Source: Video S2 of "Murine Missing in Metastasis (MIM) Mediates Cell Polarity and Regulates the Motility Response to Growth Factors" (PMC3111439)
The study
MIM is an inverse-BAR-domain protein that binds membranes and actin. The authors made mice in which the MIM gene is disrupted by a gene-trap vector, derived embryonic fibroblasts (MEFs) from them and from wild-type embryos, and compared the two for shape, actin organisation, spreading, migration and uptake of material from outside.

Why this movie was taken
It shows living MIM−/− MEFs in ordinary medium with 10% serum in a 6-well plate; a separate movie shows wild-type MEFs under the same conditions. It is a single greyscale transmitted-light view with no fluorescent marker, taken on a Zeiss Axiovert 200 with temperature and CO2 control. The yellow clock (h:min:s) runs from 00:00:00 to 00:44:56. The caption gives 12 frames per minute, while the methods give one image every 10 s. No scale bar is visible in the first or last frame. The red arrows were added by the authors to mark two sites of interest.

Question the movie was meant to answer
How do the edges and surfaces of fibroblasts lacking MIM behave over time in serum-containing medium?

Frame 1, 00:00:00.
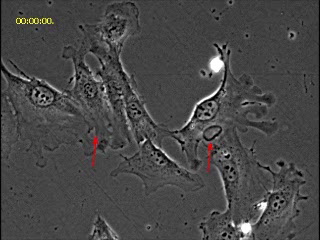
These mouse embryonic fibroblasts lack MIM and crawl by polymerising actin against the plasma membrane. In fibroblasts generally, Rac and the Arp2/3 complex build branched actin that pushes out flat lamellipodia. Where the sheet lifts off the substrate it folds back as a ruffle, and growth factors such as those in serum can also raise closed actin walls on the upper surface, called circular dorsal ruffles. These typically contract within minutes and can take up membrane, receptors and fluid by macropinocytosis. MIM binds both curved membrane and actin, so its loss could change how often such structures form or how long they last; judging that needs the wild-type movie.

The cells are already spread and polarised, with thin lamellae, drawn-out tails and nuclei with dark nucleoli. One cell extends several lobes whose dark, phase-dense ends suggest thickened, ruffling membrane. Beside its nucleus, at one arrow, lies a closed dark ring of roughly nuclear size, without nucleoli inside. It is probably a circular dorsal ruffle, though a large vacuole or a gap in the cell sheet could look similar; rapid constriction would favour the ruffle. The other arrow marks a lamella near overlapping cell margins, where no comparable ring is evident yet.

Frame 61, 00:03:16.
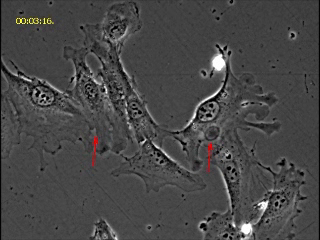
The MIM-lacking cell is drawing in the ring beside its nucleus. Over three minutes the ring's long axis shortens by roughly a quarter and its oval outline rounds up, while the sharp dark rim softens and the interior becomes denser. This steady, minute-scale change favours a circular dorsal ruffle whose actin wall is contracting or folding inward, probably as its actin network turns over. The denser interior suggests more membrane and cytoplasm gathering within or over the ring, and a plain fluid vacuole would not be expected to darken this way. A hole in the lamella being covered by advancing membrane remains possible, and no uptake vesicle is distinguishable.

The cell margins remodel more modestly. The large spread cell on the left pulls in a rounded lobe at its lower edge and leaves a narrow spike, probably where adhesion held the membrane as the sheet withdrew. Near the other arrow, ruffled margins shift but no ring forms. The cell bodies barely move, so activity is mainly at surfaces and edges.

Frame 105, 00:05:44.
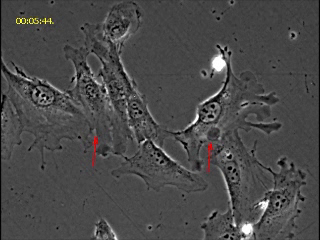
The MIM-lacking cell keeps closing the ring beside its nucleus, but more slowly than before. The ring shrinks only slightly, while its dark rim merges with the interior to leave an almost uniformly dense disc. This fits a dorsal ruffle whose actin walls have folded inward, piling membrane and cytoplasm over the enclosed area, though lamella filling a gap could look similar. Because the disc persists, closure is incomplete or the folded material has not yet dispersed; no bright vesicle shows that fluid has been taken up.

The cell near the other arrow thickens the end of its lamella: dense patches along the lower margin darken over the two and a half minutes. Protruding membrane is probably lifting and folding back there as peripheral ruffles, and still no closed ring forms.

The ring-bearing cell's nucleus shifts slightly toward its lobed side, and the margin behind it bends inward, perhaps through actomyosin pulling. The lobes themselves barely advance, so this is remodelling more than migration.

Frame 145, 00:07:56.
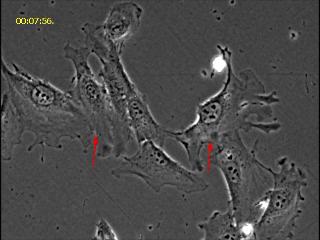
The MIM-lacking cell now almost finishes closing the ring beside its nucleus. The dense disc shrinks progressively to a small, faint spot with no visible rim, so the earlier slowing was not a stall. This centripetal collapse strongly favours a circular dorsal ruffle whose actin wall contracts and disassembles, returning membrane to the cell surface or internalising it, although a lamellar gap closing could also end this way. From the first frame the structure has lasted almost eight minutes. No bright vesicle is left, so fluid uptake is not shown.

The same cell flattens a rounded, phase-dense lobe on its far side into a broader, thinner lamella, probably as folded membrane spreads back onto the substrate, while its narrower lobes hold position. Near the other arrow, the dense patch at the lamella's end persists and becomes more rounded, without a clear closed ring. The spread cell on the left shortens its retraction spike, suggesting that the tip adhesion is releasing.

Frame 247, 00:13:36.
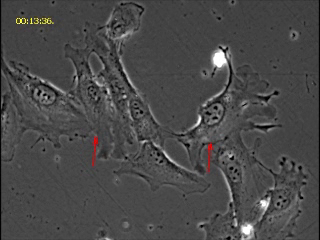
The MIM-lacking cell finishes closing the ring beside its nucleus: the last faint spot is gone within about a minute, and the surface there stays smooth for the next four to five minutes. This clean disappearance fits a circular dorsal ruffle that has disassembled its actin, setting its visible life at a minimum of eight to nine minutes. No new ring forms at the site, and no vesicle marks uptake.

The same cell now remodels its edge. It thins its lowest lobe into a narrow, dark spindle, probably because a tip adhesion holds while the sheet around it withdraws, and its broad middle lobe stays spread. Its thin upper lamella changes from a smooth-edged sheet to a scalloped, folded one, suggesting uneven local protrusion and withdrawal. Its nucleus creeps on toward the lobes and by now lies about a quarter of its own length from where it began, so this cell is translocating slowly while the other nuclei hardly move.

Near the other arrow, the rounded dense patch breaks up into a ragged, dark-tipped margin, which favours peripheral ruffling. Beside it, the spread cell on the left pulls back its lower edge and leaves a detached dark bead where a spike tip had been, probably membrane still stuck to the substrate.

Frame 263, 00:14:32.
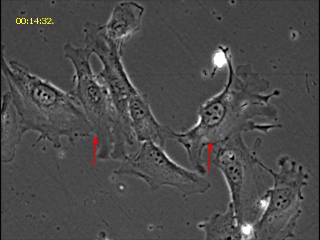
The MIM-lacking cells hold their overall shape over this minute, and only thin edges remodel slightly. The ring-bearing cell keeps its narrow spindle and its broader middle lobe at nearly the same length, which fits tips held by adhesions while the membrane between them is quiet. Its thin upper lamella refolds a little: the rounded scallops become flatter and more angular, probably through local actin assembly and withdrawal, with no net advance.

No ring reforms beside its nucleus, more than five minutes after the earlier one vanished, so this site is not cycling rapidly through dorsal ruffles. Near the other arrow, the dense lamella tip persists without closing into a ring, while the neighbouring spread cell keeps its short retraction spikes. The bright particles moving below these cells drift through cell-free medium, so they are not evidence of uptake. Nuclei stay in place; one minute is too short to judge migration.

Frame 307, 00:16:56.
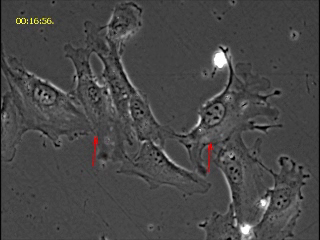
The MIM-lacking cell near the second arrow gathers the dense tip of its lamella into a small, dark spot: the band along the margin narrows over about two minutes, then its edges blur slightly. Probably the folded membrane and actin of the ruffle are drawing together. No open ring preceded it, so peripheral ruffle collapse fits better than a second circular dorsal ruffle.

The spread cell beside it withdraws its fan of retraction spikes within roughly the first minute, leaving a smooth concave edge that ends in a dark, pointed foot. Tip adhesions probably released along the arc while the foot held, so tension in the cortex rounded the edge between anchors.

Particles drifting in from the medium slow as they meet these margins, and one dims over the lamella. They may be touching the cell surface, but weakening flow or leaving focus would look the same, so uptake remains unshown. The ring-bearing cell refolds its upper lamella, keeps its lobes and raises no new ring.

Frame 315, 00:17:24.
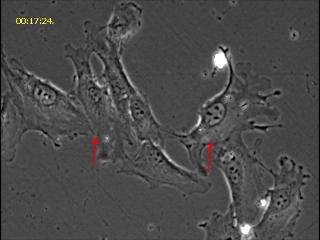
The MIM-lacking cell near the left arrow lets its ruffled lamella tip thin out a little while the other cells hold their form. Within half a minute the compact dark spot loses some of its density but stays in place and does not clearly spread. Folded membrane gathered there is probably beginning to settle, and still no closed ring forms.

Over the same lamella, the particle that had dimmed becomes bright again, nearly in place. This weakens dimming as a sign of uptake: a particle resting on or hovering above a moving surface, turning or shifting through focus, explains it better, and the particle at the neighbouring spread cell's pointed foot flickers similarly.

The ring-bearing cell keeps its lobes and raises no new dorsal ring. Its nucleus and those of its neighbours shift too little to judge in this time, so the visible change is confined to thin, ruffling edges.

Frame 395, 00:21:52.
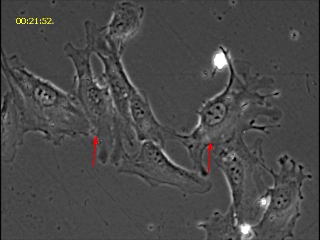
The MIM-lacking cell near the left arrow splits its ruffling lamella tip into two blunt lobes. The single dense band breaks up over the first minute or so, then two side-by-side rounded ends darken and sharpen, with a cleft between them. Membrane is probably being pushed out or held by adhesions at two points while the stretch between lags. Still no closed ring forms there.

The bright particle over this lamella does not leave: within about a minute and a half it moves to the arrow tip, where cell margins meet, darkens, and lodges there as a small flickering spot. A second particle, which had stopped at the lamella's tip, creeps back along the lamella toward the same place, and a third moves from the spread cell's foot inward over that cell. Small objects bound to the upper surface of fibroblasts are known to be carried rearward with the actin flow (PMC5299216), so these particles have probably stuck to the cells. Being carried over the surface is not uptake.

The spread cell loses its dark foot, leaving a shallow, scalloped edge, as expected if that anchor was releasing. The ring-bearing cell extends its rounded middle lobe slightly and shortens its lowest spindle a little. No new dorsal ring appears, now more than twelve minutes after the first closed.

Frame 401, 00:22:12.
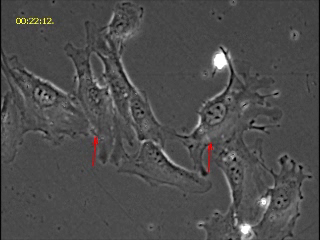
The MIM-lacking cells begin a small change where two margins meet at the left arrow, while the rest holds its shape over these 20 seconds. A thin, oblique dark line appears beside the lodged particle, running from it toward the arrow tip. It could be a fold rising along the cell-cell margin or the first parting of the two margins, and so far it encloses nothing.

The lodged particle stays put and flickers, and the second particle remains on the lamella just beyond the arrow tip. The lamella keeps its two dark, blunt lobes and the cleft between them, which fits two ends held by adhesions or thickened membrane. The ring-bearing cell keeps its middle lobe and narrow spindle, and the surface beside its nucleus stays free of a ring.

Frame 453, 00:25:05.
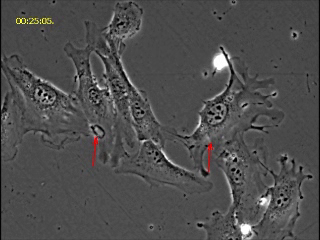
A MIM-lacking cell now raises a second ring, this time at the left arrow, where the margins of two cells meet. The thin dark line there lengthens and darkens, an arc bows out from one side of it within about a minute, and the two close into a widening, dark-rimmed ring smaller than the first. Dark rims in phase contrast match dense actin in known circular dorsal ruffles, which grow outward from points (PMC4289068), so this is probably the growth phase of one. A gap opening between the overlapping cells could look similar, and the straight first side, lying along the margin, keeps that alternative open.

The particle that had lodged at this margin stays at one end of the ring. The second particle reaches the opposite rim and late in the interval shines inside the ring, so the structure encloses or underlies material from the medium; whether membrane will seal over it is not yet shown.

The spread cell beside it pushes out a new, thin, folded lamella in front of its old margin, replacing earlier withdrawal with protrusion. The cell that bore the first ring deepens the hollow at the base of its middle lobe while the blunt tip creeps forward, and its own dorsal site stays quiet. The suddenly darker granules and nucleoli reflect a focus shift, which came after the ring had opened.

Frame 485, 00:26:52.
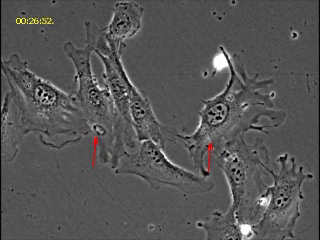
The MIM-lacking cells stop widening the second ring and begin to draw it in. The ring at the left arrow holds its size briefly, then shortens modestly while its thick dark rim thins, most clearly in the last half minute. This fits a circular dorsal ruffle passing from outward growth to contraction as its actin wall thins or folds inward. Its interior stays brighter than the surrounding cell and medium, whereas the first ring's darkened as it closed, so a small gap resealing between the two cell margins remains a real alternative.

A round dark knot stands at the end of the ring where the particle had lodged, so it is probably that particle, perhaps with membrane gathered around it. A second dark body appears on the opposite side of the rim and then crosses into the ring's interior, probably the other particle. The closing structure therefore seems to hold solid material, but nothing yet shows whether it is sealed in.

The spread cell beside it turns the double, folded edge of its new lamella into one dark, continuous line, probably as the thin edge lifts or thickens, without clear further advance. The first ring-bearing cell keeps its hollowed lobe and raises no new dorsal ring.

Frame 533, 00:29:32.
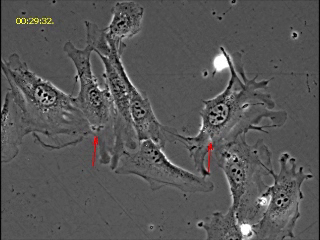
The MIM-lacking cell finishes closing its second ring. The ring at the left arrow contracts over about a minute and a half, flattens to a slit, and by about two minutes has no open centre. From its first dark line to closure it lasted about six and a half minutes, growing and then shrinking as expected of a circular dorsal ruffle whose actin wall assembles and then disassembles. A small gap between the cells that opened and resealed would look much the same.

Closure leaves two bodies: a dark spot where the first particle had lodged before the ring opened, and a small elongated one beside it that keeps changing its angle. The second is probably the particle seen inside the ring. Either could be under the closed membrane or still on top of it, so uptake remains unshown.

The first ring-bearing cell narrows its uppermost side lobe from a blunt band into thin, pointed branches, probably as membrane withdraws between tip adhesions. The dark knob that had ended its next lobe, already cut off from the withdrawn stalk, fades away, while the rounded lobe below it grows. That cell's nucleus creeps further toward its lobes, and its earlier dorsal site raises no new ring.

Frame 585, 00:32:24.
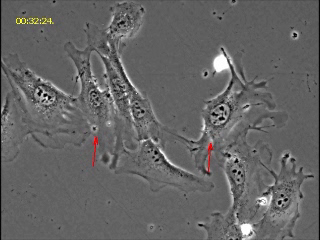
The MIM-lacking cells hold one body where the second ring closed and move another inward from it. At the left arrow, a round spot with a dark centre and bright surround stays where the first particle had lodged before the ring opened. The elongated body beside it separates within about a minute and travels slowly over or within the neighbouring lamella toward the cell bodies, changing its angle all the way; its bright flash at the end is one more such flicker. Inward travel makes a particle carried in a macropinosome a reasonable candidate, yet rearward flow of the upper surface would carry a stuck particle the same way, so uptake remains unshown. The open ring does not return.

Between the elongated cells and the cell below them, a blunt lamellar lobe gradually becomes a clearer crescent around a paler centre, probably as its rim stays folded while the middle thins; it remains open on one side. The spread cell on the left loses much of its dark lower line, consistent with a raised edge settling flat. The first ring-bearing cell's nucleus again creeps toward its lobes, while the others barely move, and the first dorsal site stays quiet.

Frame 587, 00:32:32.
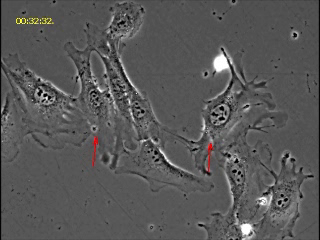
The MIM-lacking cells hold their shape over these eight seconds: no lobe, retraction spike or nucleus moves appreciably, and no new dorsal ring rises at either site. This interval is too short for the minute-scale actin remodelling seen earlier to produce a clear edge movement.

The elongated body over the lamella beside the left arrow goes from bright back to dark in nearly the same place. It had already been dark on its way from the closed ring, so this is a brief flicker, as expected of a small elongated object turning or changing height in the focal plane. Freedom to turn means it is not held rigidly: it could be loosely attached to the surface or lie in a fluid-filled vesicle.

The compact spot at the arrow tip stays in place, and whether it lies on the surface or inside the cell remains open.

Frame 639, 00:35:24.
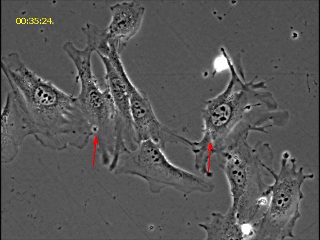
The MIM-lacking cells let two raised folds settle instead of closing them into rings. Between the elongated cells and the cell below, the lamellar crescent fades gradually and its rim narrows. It never closes, so it behaves as an open ruffle losing its folded membrane, probably as the actin supporting it is dismantled, and not as a third dorsal ring. The spread cell on the left loses the rest of its thick, dark lower line. Its edge is now thin and scalloped, which fits a lifted margin flattening with small uneven protrusions. Near the left arrow, one of the two blunt lobes narrows into a dark bar, probably as its sides withdraw from a held tip.

The compact spot at that arrow stays in place while its contrast flickers. It marks where a particle had lodged before the second ring opened, so the particle itself, with or without membrane around it, explains it better than a leftover fold. The elongated body continues slowly toward the cell bodies, still turning, and is now well inside the lamella from where the ring closed. Transport within the cell and rearward surface flow both fit this path. The first ring-bearing cell's nucleus keeps creeping toward its lobes; other nuclei barely move.

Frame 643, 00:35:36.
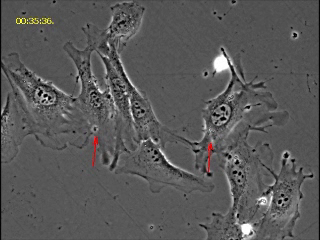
The MIM-lacking cells hold their shape over these 12 seconds: lobes, scalloped margins, tails and nuclei stay in place, and neither arrow site raises a new ring. Any actin turnover at the edges is therefore balanced, or too small to resolve in so short a time.

The only local differences are in the two bodies left by the second ring. The compact spot at the left arrow changes its contrast slightly without moving, and the elongated body nearer the cell bodies stays near its place. Both are within the flicker these objects have already shown, as expected if small particles turn or shift slightly in height. A fixed spot could be a particle stuck to the margin or one enclosed in a vesicle, and this interval does not separate them.

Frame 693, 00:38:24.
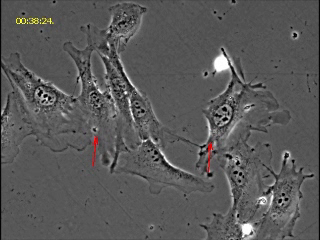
The MIM-lacking cell that bore the first ring now pulls in its margin near the right arrow, on the side away from its broad lobes. The dark knot where a thin process from the elongated cells reaches this cell shifts toward the cell body, the small lamella below it becomes narrower and ragged, and the edge beside the nucleus turns smooth, concave and bright-rimmed, mostly in the last half minute. Actomyosin tension is probably drawing this side in and thickening it as adhesions weaken. The nucleus shifts further toward the lobes, slightly faster than before, and now lies more than half its own length from where it began.

On the lobed side, the rounded middle lobe advances a little and becomes blunter, while the spindle below it and the uppermost pointed branches shorten. Rear retraction thus joins a slow forward movement of front and nucleus that was already under way, as expected of a migrating fibroblast whose tail had lagged.

At the left arrow, the compact spot stays in place and flickers without lasting change in size. The elongated body stops its inward drift and turns near one place, which fits a loosely held particle; uptake remains unshown. No new ring rises.

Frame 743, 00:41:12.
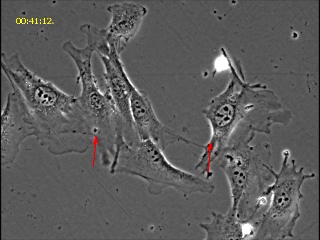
The MIM-lacking cell at the right arrow continues to draw in its rear. The ragged small lamella behind its nucleus narrows gradually into a fork of thin, pointed tails, the dark knot there thins out, and the bright-rimmed concave edge lengthens toward the fork. Actomyosin tension is probably pulling the sheet in while a few adhesions hold the tail tips. The nucleus moves further toward the lobes and the middle lobe spreads thinner, so front, nucleus and rear now move the same way: slow, directed migration and not just shape change.

The spread cell on the left smooths its scalloped lower margin: the cusp between two scallops disappears and the edge bulges into a broad, thin arc, as expected if lagging points are filled by protrusion.

At the left arrow, the dark-centred spot persists in place, now almost twelve minutes after the second ring closed. The elongated body nearer the cell bodies fades and then shows only as a brighter streak; it may have changed height, so its end does not settle whether it was inside the cell. No new dorsal ring appears.

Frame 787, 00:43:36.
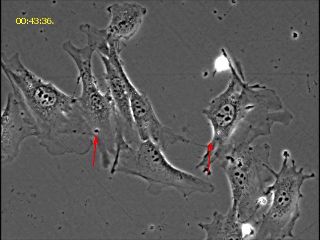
The MIM-lacking cell at the right arrow now fills in its front. The dark spindle below its middle lobe gradually loses contrast and merges into a broader, thin lamella, so the stepped lower margin becomes a more continuous slope. Actin-driven protrusion is probably spreading membrane between points that had lagged or been held by adhesions. Behind the nucleus, the forked tail barely shortens, and its thick tip splits into short prongs; some adhesions probably still hold. The nucleus advances a little less than in the preceding minutes, so the held tail may be slowing the cell body while the front keeps spreading.

The uppermost cell rounds off its ragged lower edge, leaving fine strands, as expected when a margin withdraws between remaining attachments.

At the left arrow, the spot left by the second ring persists, now about 14 minutes after closure, with its dark and bright sides rearranged and only a slight displacement. A particle turning in place or a focus change could cause that rearrangement, so uptake remains unshown. No third dorsal ring appears.

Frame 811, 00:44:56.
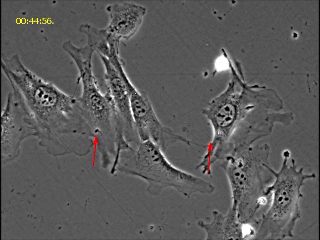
The MIM-lacking cell at the right arrow slowly tidies up its rear. The swollen tip of its forked tail shrinks into fine, uneven prongs, while the fork as a whole barely shortens. Probably membrane is drawing back around adhesions that still hold. At its front, the middle lobe becomes blunter and denser without clear advance, as if its edge is thickening or folding, and the nucleus hardly shifts in this short time. Elsewhere, margins shift only slightly.

At the left arrow, a dark spot with a bright side remains about 15 minutes after the second ring closed. It lies where a particle had lodged before that ring opened, so it is probably that particle; whether it is on the surface or enclosed cannot be told.

Over the whole movie, these cells raised two closed rings, each lasting minutes, with the growth phase seen only for the second. Neither site formed another ring after closure. Edges ruffled, retracted and respread throughout. The first ring-bearing cell moved its nucleus steadily toward its lobes by about three quarters of a nuclear length, while most other cells stayed put. MIM is therefore not strictly needed for ruffling, for slow directed movement or, if the rings are dorsal ruffles, for forming and closing them; whether its loss alters their frequency or lifetime needs comparison with many wild-type cells.

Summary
Fibroblasts build branched actin under the plasma membrane to push out lamellae; excess membrane folds into ruffles, while adhesions and actomyosin tension shape retracting edges. The MIM-lacking cells did all of this. A closed ring beside one nucleus, present at 00:00:00, shrank, became dense inside and vanished by about nine minutes. A second, smaller ring began as a thin dark line at a cell-cell margin at about 00:22:10, widened past 00:25:05, then contracted and closed before 00:29:32, lasting about six and a half minutes. Both are probably circular dorsal ruffles, although resealing gaps could look similar. Neither reopened. Particles from the medium had settled near the second site first: one lodged at the margin and stayed there to the end, and another probably entered the ring and, after closure, moved inward toward the cell bodies. Meanwhile margins ruffled and left retraction spikes, and the spread cell that had withdrawn its edge pushed out a new thin lamella from about 00:22. The first ring-bearing cell crept toward its lobes throughout; its nucleus moved about three quarters of its own length. From about 00:35:36 it also drew its rear into a forked tail and merged its front lobes into a broader lamella. Most other cells barely moved.

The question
Partly answered. In serum, MIM-lacking fibroblasts keep active edges: they ruffle, retract and respread over minutes. Their surfaces also raise transient closed structures, probably dorsal ruffles. The 00:00:00 and 00:14:32 frames show the first ring present and then gone; 00:25:05 and 00:35:24 show the second ring open and then closed. Front, nucleus and rear of one cell show slow net migration. MIM is therefore not essential for edge ruffling or, if the rings are dorsal ruffles, for forming and closing them. In sampled frames of the companion wild-type movie, no ring like these was seen and edges looked steadier, but that movie is out of focus for much of its first half and each condition is one field, so abnormal frequency or lifetime is not established. Nor does either movie show whether closure causes uptake.

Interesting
1. The second ring formed beside a lodged particle, while another particle arrived at its rim; afterwards one body stayed and the other travelled inward. The ring may have engulfed a particle, but rearward surface flow, which carries attached beads toward the nucleus in 3T3 fibroblasts (PMC5299216), could do the same. Confidence is high that the lodged spot predates the ring, moderate that the travelling body was inside it, and low in uptake. Fluorescent dextran or beads with a membrane marker and surface quenching would separate these.

2. The ring-bearing cell touched a process from the elongated cells early on; by 00:44:56 they were nearly separated, with its front spreading away. Its nucleus was already moving that way in the first minutes, so late contact loss did not start the movement. Contact inhibition of locomotion could have polarised it earlier, but so could chance. Confidence is high in the movement, low in cause. Rac and RhoA biosensors during many contacts would test it.

3. Neither site raised another ring, although dorsal ruffles in 3T3 fibroblasts under constant conditions tend to recur every five to six minutes (PMC4289068). Loss of MIM might limit recurrence, or the rings might be resealing gaps; the second began along a cell-cell margin. Confidence is high that none returned, low in why. Actin and membrane labelling with confocal sections in many cells of both genotypes would distinguish raised walls from holes and measure recurrence.

